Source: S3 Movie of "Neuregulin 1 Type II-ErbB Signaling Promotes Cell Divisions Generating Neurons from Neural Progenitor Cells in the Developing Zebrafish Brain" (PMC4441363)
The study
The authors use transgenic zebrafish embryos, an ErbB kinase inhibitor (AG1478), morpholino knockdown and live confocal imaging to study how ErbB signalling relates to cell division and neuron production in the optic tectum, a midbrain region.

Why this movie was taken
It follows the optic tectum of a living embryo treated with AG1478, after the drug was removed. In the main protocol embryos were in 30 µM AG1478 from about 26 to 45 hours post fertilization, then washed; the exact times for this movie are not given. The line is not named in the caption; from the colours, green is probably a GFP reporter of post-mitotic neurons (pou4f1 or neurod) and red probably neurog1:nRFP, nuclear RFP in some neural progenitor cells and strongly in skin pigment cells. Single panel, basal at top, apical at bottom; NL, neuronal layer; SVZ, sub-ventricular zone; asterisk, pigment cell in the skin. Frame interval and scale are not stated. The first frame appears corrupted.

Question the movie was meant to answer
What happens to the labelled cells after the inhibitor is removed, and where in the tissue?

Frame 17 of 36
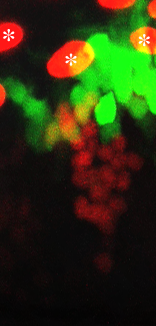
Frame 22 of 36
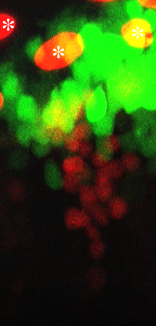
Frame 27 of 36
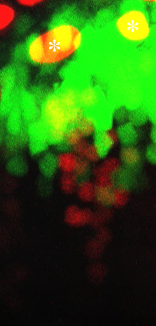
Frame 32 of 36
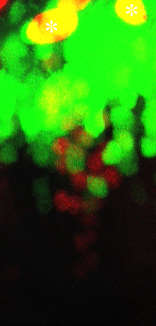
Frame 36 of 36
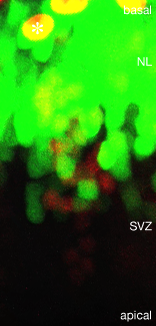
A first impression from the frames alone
Two neighbouring progenitors may divide about one frame apart, both with side-by-side daughters, away from the ventricular surface. Frames: the most apical nucleus narrows to a bright radial plate (28), becomes two small elongated bodies side by side (29), then a close pair (30-31). The nucleus just basal to it compacts at 29 and a second side-by-side pair is present by 31. By my estimate the nuclei apical to the column rise from about three at 28 to about five at 31, which two divisions would give. Inference: near-synchrony, shared orientation and a shared route out of the column suggest related cells, or cells responding to one local cue. The first division is well supported; the second rests on an uncertain count in dim, crowded nuclei. Non-apical progenitor divisions are known, so paired timing and orientation are the unusual parts.

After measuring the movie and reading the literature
Neighbouring brain progenitors divide almost together
After an ErbB blocker was washed out, one progenitor in a column of a fish embryo's midbrain clearly divided and its neighbour probably did so within about one frame, as pairs of cells do in the paper's own movies.

What is missing comes first. This is one pair in one column of one embryo, without depth, lineage or a stated frame interval, so kinship, cause and timing against chance cannot be tested.

The column of neurog1-reporter progenitors ends, on its ventricular side, in two dim nuclei. The first reader proposed that both divide about one frame apart, away from the ventricle.

The first division is certain. The most apical nucleus becomes a narrow bright plate in frame 28 and two thin bodies in frame 29, sharing its red signal almost equally.

The second is probable, about 0.75 for both having divided. This nucleus compacts in frame 28 parallel to the first; a separate body is better fitted against the column tip in frame 29; two bodies are preferred in frames 30-36 and one in frame 27. The isolated group goes from two nuclei to four while its total signal stays in the same range, and a tip nucleus remains above it. Against this, the nucleus's own signal varies so much beforehand that its 34% fall proves nothing, and fixed apertures show a small fall, as they also do for the certain division. A column nucleus settling beside it remains the main rival.

The location is doubtful for the first cell. Its nucleus moves apically in frames 13-18 and stays there until it divides, and in frames 28-29 a faint step in background, probably the apical surface, lies beside it. Elsewhere that step fits anywhere from y 273 to 318, so I hold an apical division at about 0.6. The authors show such a migration and apical mitosis in S2 and S1 Fig. Shared orientation adds little, since the second pair is oblique when first resolved.

Close timing is not unusual here. Three of the four movies opened have a labelled sub-ventricular pair: one frame (about 16 minutes) apart in S5, about 35 minutes in S1 without drug, and 74 minutes in S4. The authors chose these cells and do not remark on timing. In zebrafish retina, sister progenitors have highly correlated cell cycles. Kinship is thus the simplest guess; drug release and coincidence remain open. Cell death is unlikely.

What might be new is neighbours dividing together at two levels. That needs traced lineages, a membrane label for the surface, and intervals compared with shuffled controls.

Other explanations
1. Only N1 divided; the fourth nucleus is the column tip settling beside N2. About 0.2. For: the tip touches N2 in frames 27-29, its supposed sister lies against it, and N2's signal loss is within noise. Against: a tip nucleus remains above the pair (y 216-222 in frames 30-35), N2 compacts in frame 28, and the four-nucleus total (15,600-22,100 in frames 30-36) matches N1 + N2 alone (15,000-22,400 in frames 25-28) without an added tip nucleus.
2. N2 was already two overlapped nuclei. About 0.1 (overlaps rival 1). Against: one body preferred in frame 27, near-round in frame 26 (aspect 1.06). Depth overlap cannot be excluded.
3. Coincidence, given two divisions. About 0.35. Cannot be tested with one pair.
4. Common restart after washout, given two divisions. About 0.25. For: Fig 3C rebound. Against as sole cause: S1, without drug, has a pair about 35 min apart.
5. Focus change or cell death. Below 0.05. Neighbours do not sharpen; the products persist as four nuclei to frame 36; S3 Fig finds no rise in caspase-3 puncta (3.0 against 2.4, n = 5 each, at 38 hpf).

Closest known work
PMC4441363 (source, opened at passages): nearest case. S5, S4 and S1 show two cells of one cluster dividing 16-74 min apart. Differs: other cells, all in the SVZ, timing not discussed.
PMC3485567, How Variable Clones Build an Invariant Retina (opened): nearest outside paper. Sister retinal progenitors have highly correlated cell-cycle times. Differs: retina, known lineage, no drug.
PMC5356445, non-apical progenitors (opened at passages): non-apical mitoses giving two neurons; no paired timing in the passages returned.
PMC2791877 (abstract only): brief apical nuclear movement before mitosis, fits N1.
Left as new: only that the two cells may sit at different levels, apical and sub-ventricular; not established.

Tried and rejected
Signal halving as proof of the N2 division: dropped after tracking with bootstrap showed larger frame-to-frame scatter. Fixed apertures: a known division (N1) gives the same small fall, so not informative; multi-aperture totals rise with aperture number and were not used. Half-maximum segmentation of N2 in frames 22, 23 and 27 merged with the column. Ventricle edge by gradient and by logistic fit: scattered, so location kept as probable only. Focus change rejected. Searches for paired timing in tectal or non-apical progenitors found no closer report.

